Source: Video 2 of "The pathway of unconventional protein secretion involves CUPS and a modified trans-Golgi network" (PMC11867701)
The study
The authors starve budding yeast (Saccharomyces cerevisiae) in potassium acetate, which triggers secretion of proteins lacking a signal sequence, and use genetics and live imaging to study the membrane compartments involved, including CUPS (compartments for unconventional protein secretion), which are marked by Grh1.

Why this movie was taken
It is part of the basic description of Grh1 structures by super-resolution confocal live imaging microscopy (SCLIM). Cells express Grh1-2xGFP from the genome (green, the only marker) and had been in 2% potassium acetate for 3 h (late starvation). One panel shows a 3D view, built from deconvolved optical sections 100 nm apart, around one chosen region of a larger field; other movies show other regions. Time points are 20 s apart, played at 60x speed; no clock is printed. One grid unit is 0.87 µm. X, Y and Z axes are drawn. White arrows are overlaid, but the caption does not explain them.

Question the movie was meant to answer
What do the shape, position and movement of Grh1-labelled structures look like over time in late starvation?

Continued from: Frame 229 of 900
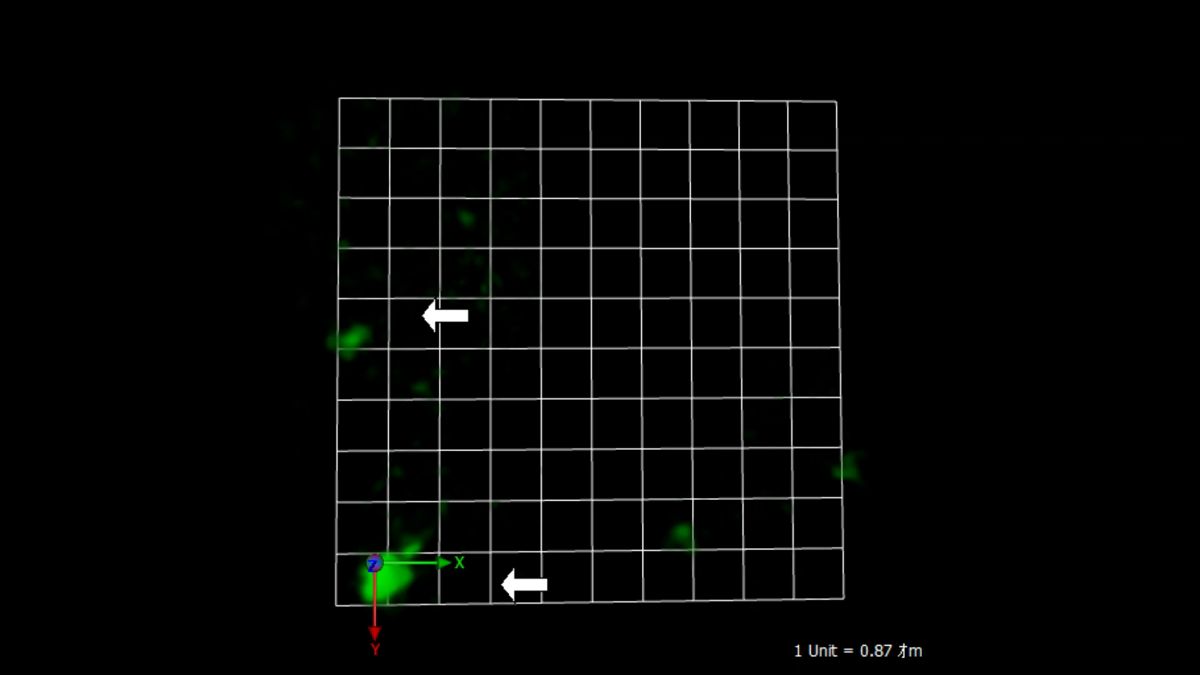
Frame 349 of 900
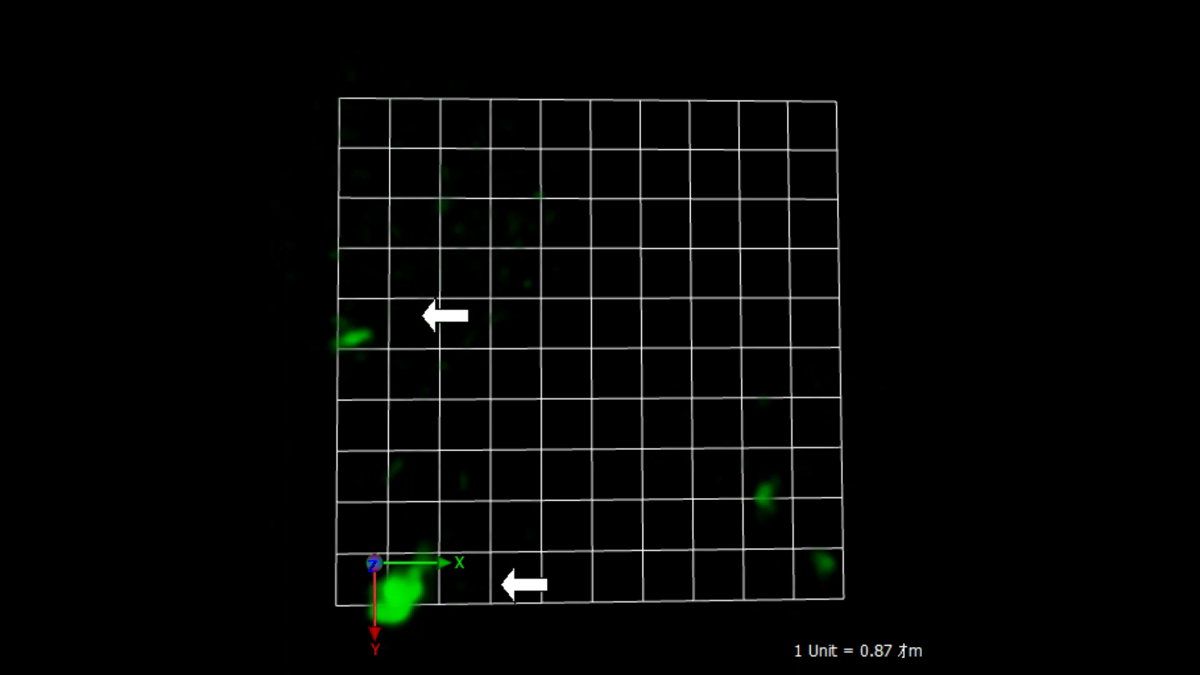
The lower left Grh1 compartment settles for about four minutes, its core ending only about 0.35 µm from where it began, so its excursions are intermittent rather than continuous. A dim extension recurs on the same side, shortening into a taper, thinning to a spike, broadening, forking and ending as a soft-tipped arm. Because it outlasts the large movement, drag alone does not explain it. A flexible fringe still joined to the core, perhaps linked to neighbouring membrane such as ER, fits better, though no partner is labelled. The core briefly shows a small dim pit, consistent with folded or cupped membrane, then looks filled again. Beyond the fringe, about 2 µm from the core, a small Grh1 spot comes and goes at the place where earlier spots and the arc stood. It is therefore probably a separate small structure that hardly moves, flickering with depth or Grh1 content.

The upper left compartment stays in place while passing from cup to diffuse lobe to compact body to spindle.

On the right, one body appears as a ring about 0.5 µm across. Two bodies then lie about 1.3 and, one step later, 0.7 µm apart before one bright body with a fringe is seen. Fusion is possible, but the signal then dims and two bodies reappear about 1.6 µm apart, so overlap or movement in depth remains equally plausible.

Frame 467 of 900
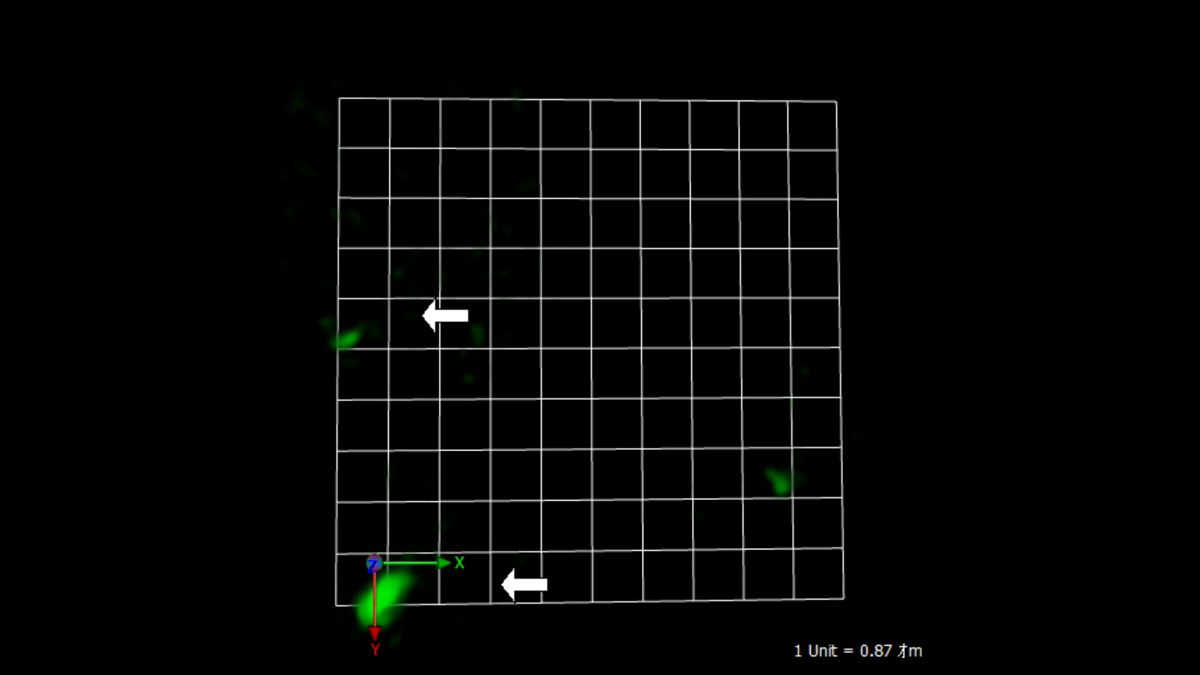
The lower left Grh1 compartment keeps its arm for most of these four minutes, then loses it as the body reorganises. The arm first stretches into a thread over 1 µm long, fades, and reappears as a thin curved strand, which supports a flexible extension whose Grh1 content or depth varies. The body then broadens around a dim hollow, and about 40 s later it is a smooth spindle without an arm. The arm membrane may have been drawn into the body, which would make the link reversible, but it may also have detached or turned out of view.

The upper left compartment stays put, loosening into a hooked, dim cluster before compacting again. A small Grh1 spot appears about 0.5 µm away, then one about 1 µm away, then neither. A departing carrier is possible, but its identity and release are unresolved.

On the right, only one prominent body remains visible. It varies from compact to three-lobed and, if it is one body, roams by up to about 1.8 µm per 20 s step, while the left-hand cores usually shift by 0.2 µm or less. The two sides thus hold Grh1 compartments of very different mobility. Fusion was not seen, and loss of its partner from the imaged volume is equally plausible.

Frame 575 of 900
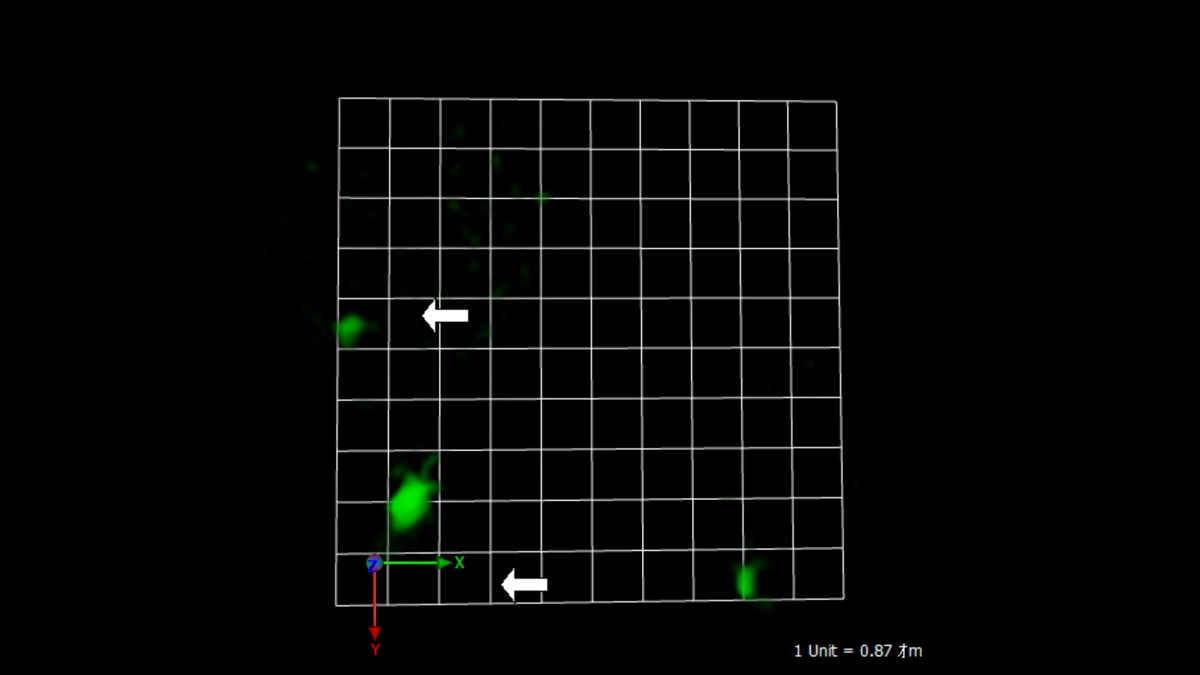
The lower left Grh1 compartment stays near one place for about three minutes, then makes its largest excursion so far, about 1.5 µm within one 20 s step. The upper left compartment shifts only about 0.25 µm, and the right-hand body moves about 1 µm in a largely opposite direction, excluding whole-field drift. The core remains bright and intact, so the compartment seems to relocate whole rather than disassemble. Motion along a tether or cytoskeleton, movement of a larger organelle, or rolling of a separate cell could each explain this.

Before the jump, the body becomes patchy and regrows its arm, so the arm's earlier loss was temporary. A small Grh1 spot just beyond the arm appears once, and another stands again at the recurring place about 2 µm from the core. The core then moves toward them, stopping about 0.6 µm short of the recurring spot. Two thin prongs now point that way and a faint streak trails; the spots are no longer distinct. They may be hidden among the prongs or have been absorbed, but no fusion is resolved.

The upper left compartment loosens into a loop and separate-looking pieces, then becomes compact again, so apparent fragmentation there is reversible.

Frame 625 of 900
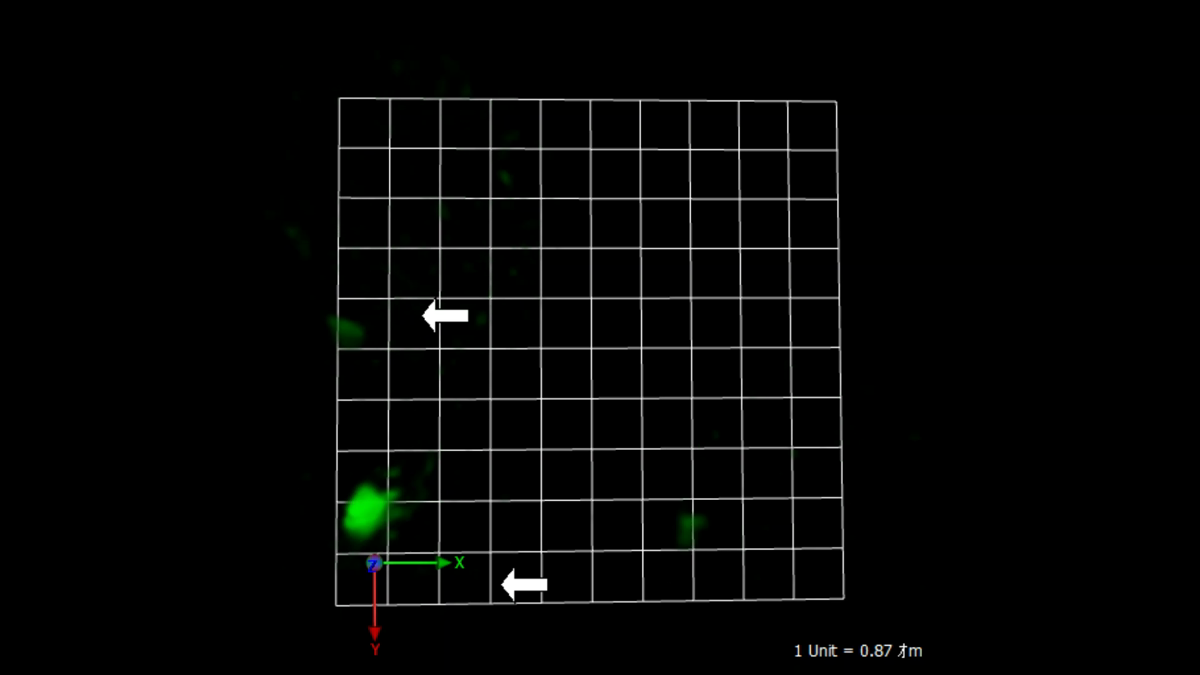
The lower left Grh1 compartment retreats by about 0.8 µm over roughly two minutes, probably while its outer fringe stays held. Its core moves mainly in two short shifts, but the far tip of the fringe remains within about 0.3 µm of where the leading prong pointed. The link changes from a broad fringe to a loop, a thin arm about 1 µm long, another loop, and finally separate-looking spots with a faint streak at the old tip. This fits a flexible membrane attached at its far end better than an arm merely dragged by the core. The anchor could be ER or another organelle, but it is unlabelled, and scission cannot be excluded.

The upper left compartment stays in place but becomes a curved body with small Grh1 spots nearby, then a dim wedge. The spots vanish, so release or reabsorption is unresolved. The right-hand body jumps 1–2 µm and dims; since the lower left core stays bright, movement in depth or Grh1 loss is likelier than bleaching alone.

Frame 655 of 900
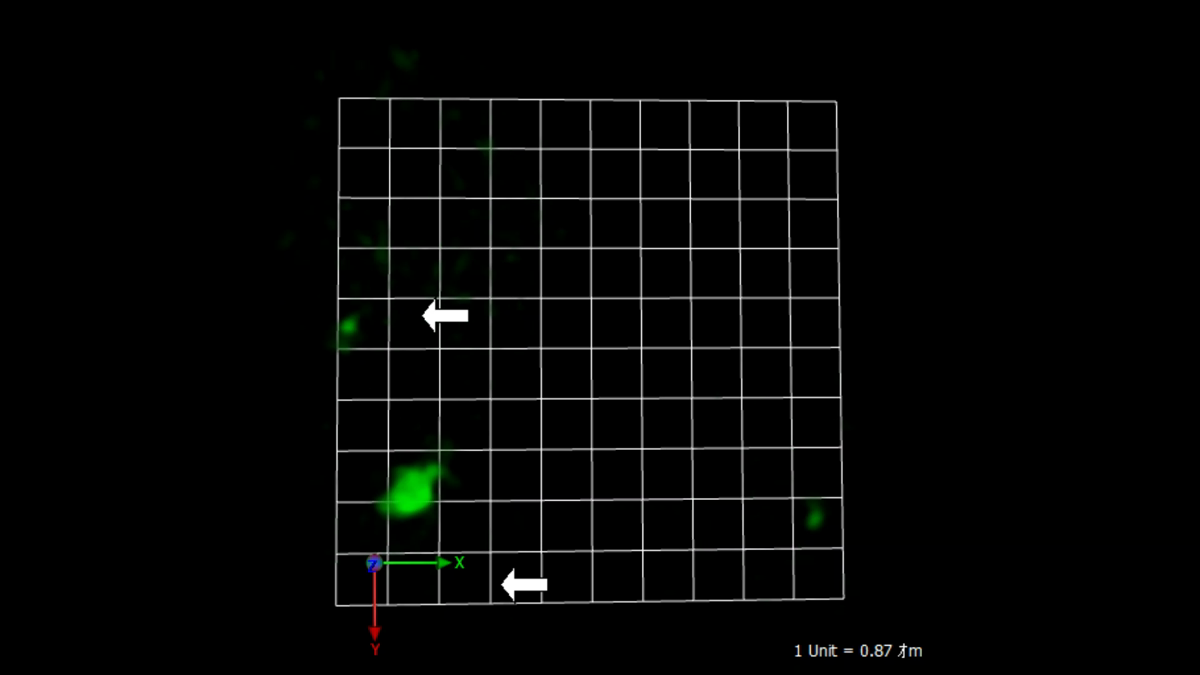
The lower left Grh1 compartment reverses again, and its core gathers back toward its fringe. Over roughly a minute it becomes knobbly, rounds into a dense body about 1 µm across, then moves about 0.7 µm in the last step toward where the faint streak lay. The scattered spots beside it give way to a short, thick arm with a faint forked end. A core recoiling along a flexible, still attached fringe would fit, with spots being parts of that fringe. However, the far tip was not steadily visible and shifted about 0.5 µm in between, so the earlier case for a fixed anchor is weaker. Fusion is not resolved.

The upper left compartment stays in place, passing from dim wedge to compact body to a ring about 0.5 µm wide with an arm, then a small bright dot with a dim tail. The ring suggests cupped or looped membrane.

The right-hand body jumps about 1.7 µm and brightens, lengthens to about 1 µm and ends as a small dot. If it is the same body, its earlier dimming was not lasting Grh1 loss.

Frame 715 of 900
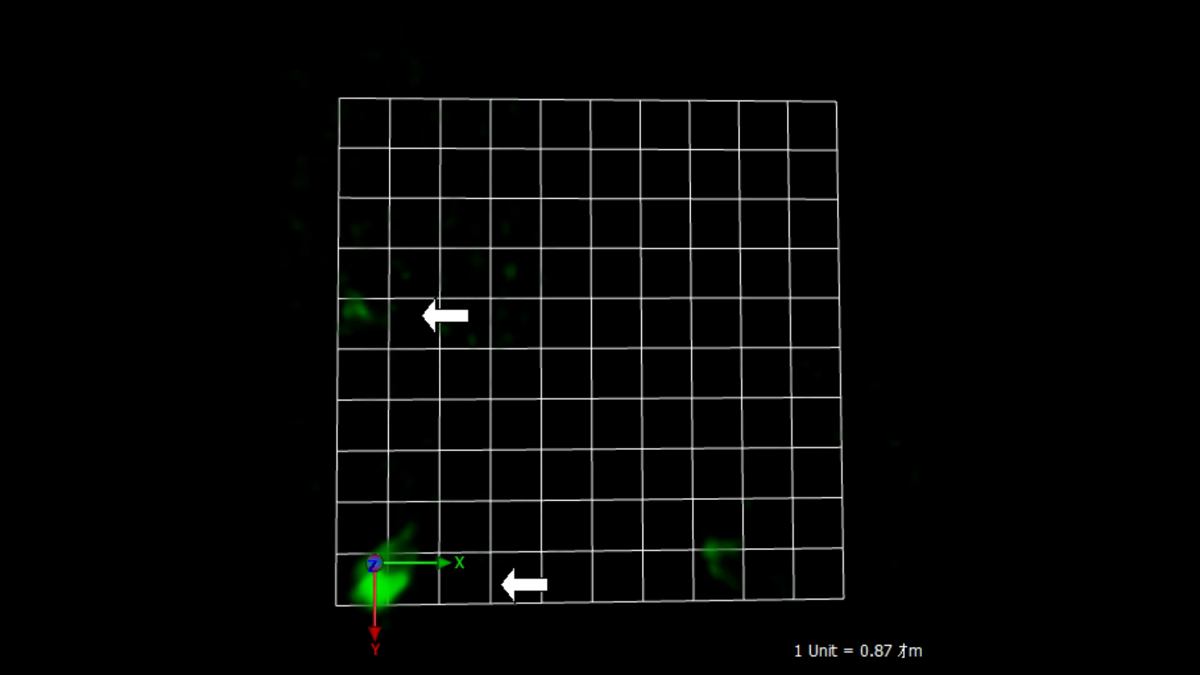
The lower left Grh1 compartment makes a sustained outward run, which simple back-and-forth motion does not cover. It creeps about 0.5 µm over roughly 80 s, then covers about 0.6–0.65 µm in each of the last two steps. Its distance from the upper left compartment grows from about 3.1 to 4.8 µm, mostly by its own motion; the upper left one shifts about 0.4 µm the other way in the last step. Cytoskeletal transport, organelle movement or cell rotation could each drive this.

The fringe goes from several short lobes to a forked arm, then is barely visible, and ends as a trailing arm nearly 1 µm long. The arm's tip ends over 1 µm from where the fork was, so this argues against a fixed far-end anchor and fits flexible membrane carried by the core. Shedding and regrowth remain possible. As the core runs off, a faint spot again shows at the recurring place, left behind rather than towed. The core dims before the last step and then brightens, probably through movement in depth.

The upper left compartment compacts, breaks into dim pieces and ends hooked. The right-hand body rests for one step, then jumps 0.8–1.7 µm per step and opens into a dim, branched shape.

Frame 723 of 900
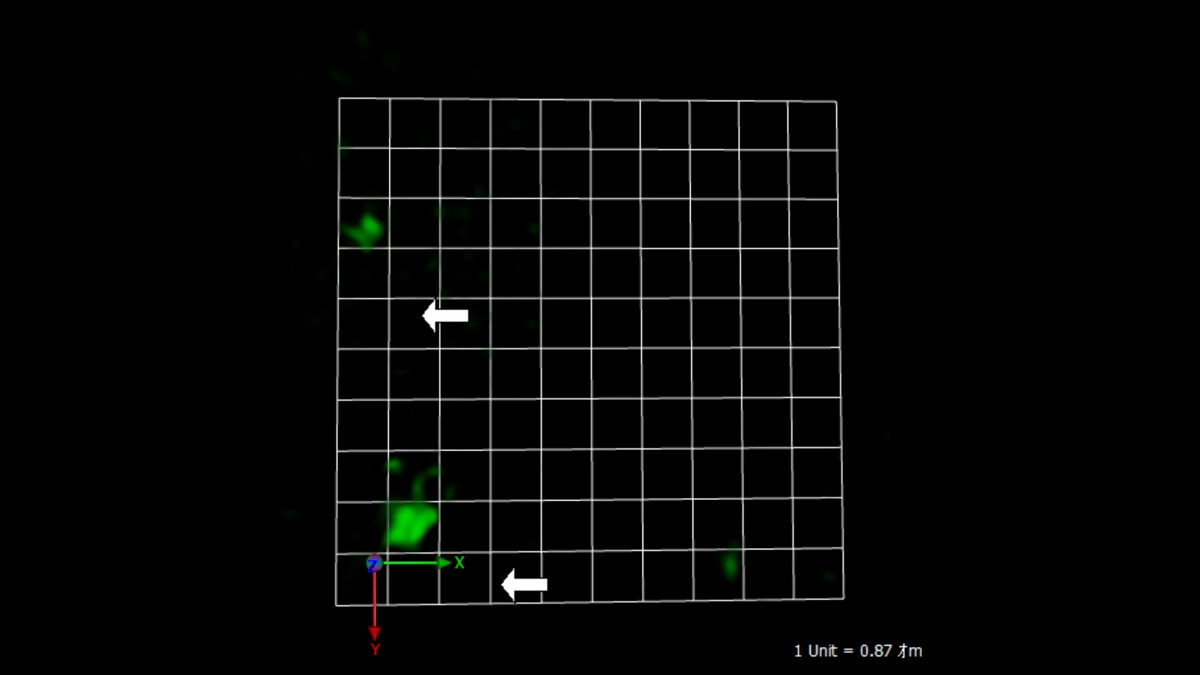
Both left-hand Grh1 compartments move together in one 20 s step, so the upper left one, which had kept its place until now, is not fixed. It shifts about 1.4 µm and the lower left core about 1.1 µm in a similar direction, while the right-hand signal stays within about 0.35 µm of its last position. That excludes whole-field drift. One cell shifting or rolling, or two touching cells moving together, could do this, as could a larger organelle carrying both. Their spacing changes only from about 4.8 to 5.1 µm.

The lower left core ends where its arm tip was, and a thin, curled extension of about 0.7 µm now leads. The arm keeps its side when motion reverses, so towing alone does not explain its direction. One small Grh1 spot lies about 1 µm from the core, bright and at the same place as the earlier recurring spot. It has not joined the shift, which makes release from the core unlikely and, if it lies in the same cell, weighs against simple translation of that cell. Parallel bright bands return in the core, which suggests folded sheets or bundled tubules, though motion streaking remains possible.

The upper left compartment brightens into a compact, pronged body. The right-hand branched form becomes a small rod, possibly by turning.

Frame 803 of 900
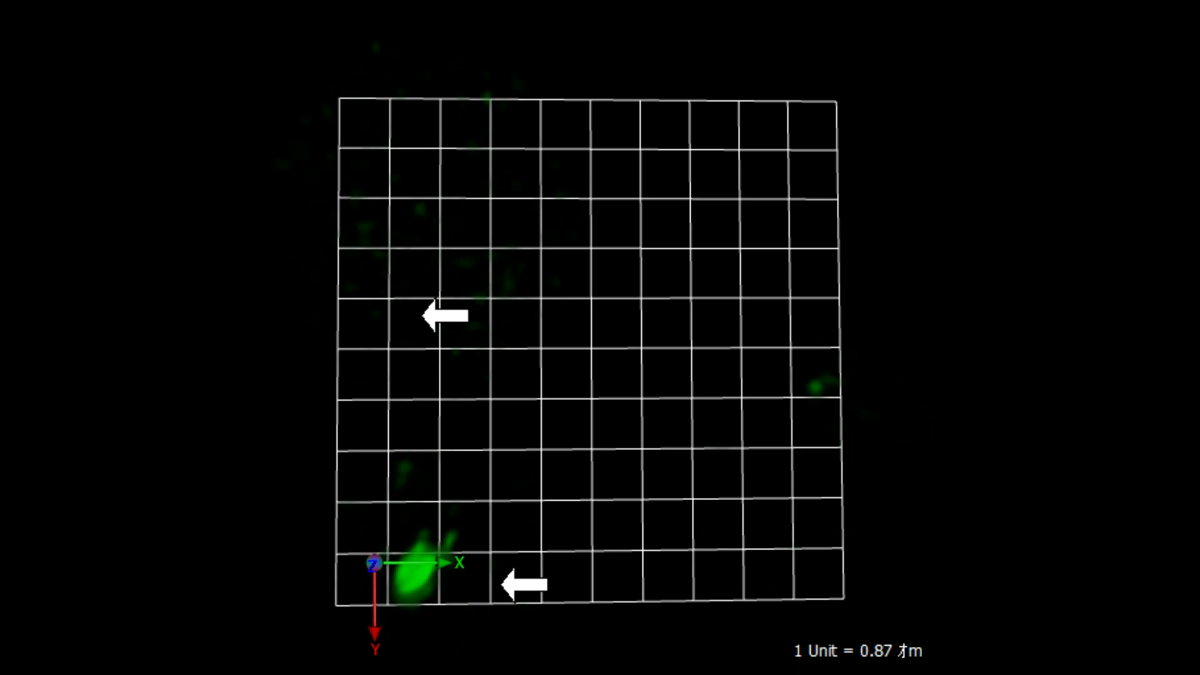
The upper left Grh1 compartment flickers out of view while the lower left one stays bright, so bleaching alone cannot explain the loss. It is compact at first, fades to fragments, returns about 20 s later as a clear body, dims, disappears, shows once more as a small bright body and is gone again by the end of these nearly three minutes. It also shifts by up to about 1.2 µm per step, having lost its former fixed place. Repeated returns make movement in depth likelier than lasting Grh1 dispersal.

The lower left core ends a net 0.8 µm farther out, but only after reversing: it moves in steps of 0.3–0.9 µm, runs outward, swings back inward about 0.8 µm and runs out again, with sideways shifts too. Its parallel bands vanish, as expected of a transient arrangement or motion streaking. It rounds up, losing its curled extension, then becomes a spindle with two short prongs on the former side, so that side again favours protrusion. A dim Grh1 spot reappears within about 0.2 µm of the earlier one, now about 1.7 µm from the core. Since a spot recurred there long before this run, it is probably a separate, nearly fixed structure rather than membrane left behind.

The right-hand signal dims, then reappears over 3 µm away as a small dot; its identity is uncertain.

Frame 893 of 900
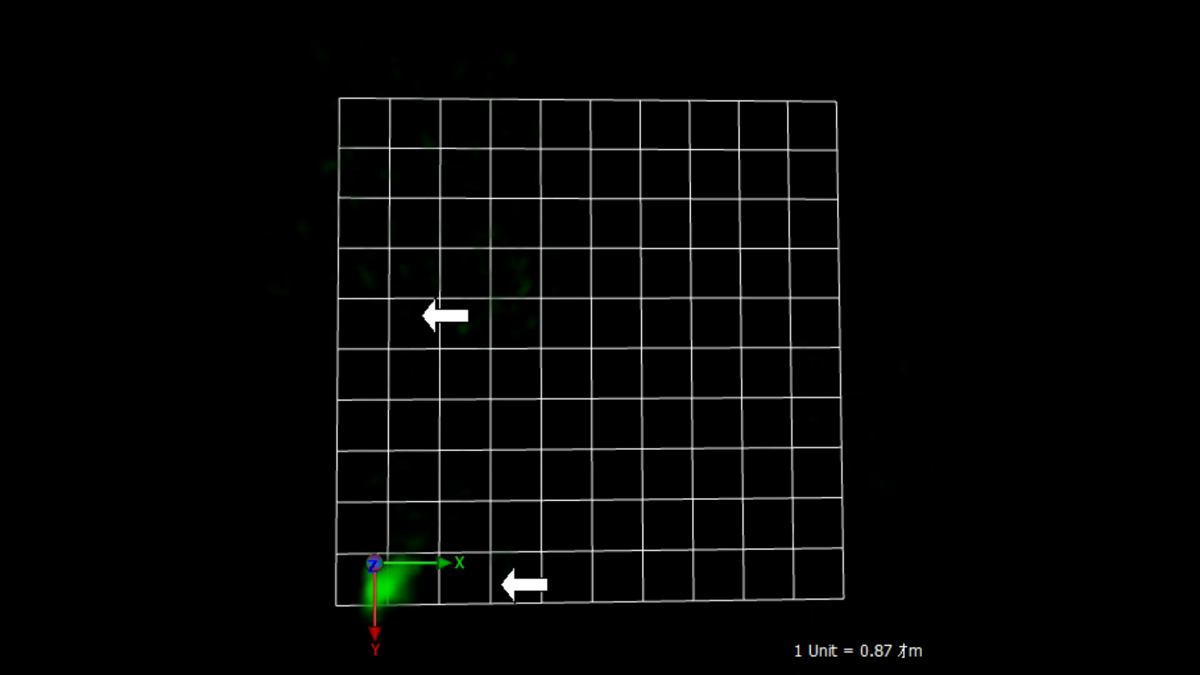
The lower left Grh1 compartment slows after moving about another 0.6 µm, mostly sideways and only slightly outward. It covers most of that in the first minute or so of this three-minute interval, then wanders within about 0.3 µm. Its body broadens and narrows repeatedly but stays in one piece, so a coherent yet pliable membrane cluster still fits best.

The fringe keeps its usual side. Its prongs merge into a taper, fade to a streak, appear as a row of small spots, then leave only a dim shoulder. It could be retracting, fragmenting or leaving the imaged depth; the core's softer outline suggests that depth contributes. The recurring dim spot shows faintly at its usual place for over a minute while the core moves, in keeping with a separate structure, then vanishes.

The upper left compartment does not return. On the right, a branched body, then small bodies up to about 3 µm apart, appear intermittently before disappearing. Movement out of the volume is probable, but bleaching or Grh1 dispersal may contribute, so these losses do not establish disassembly.

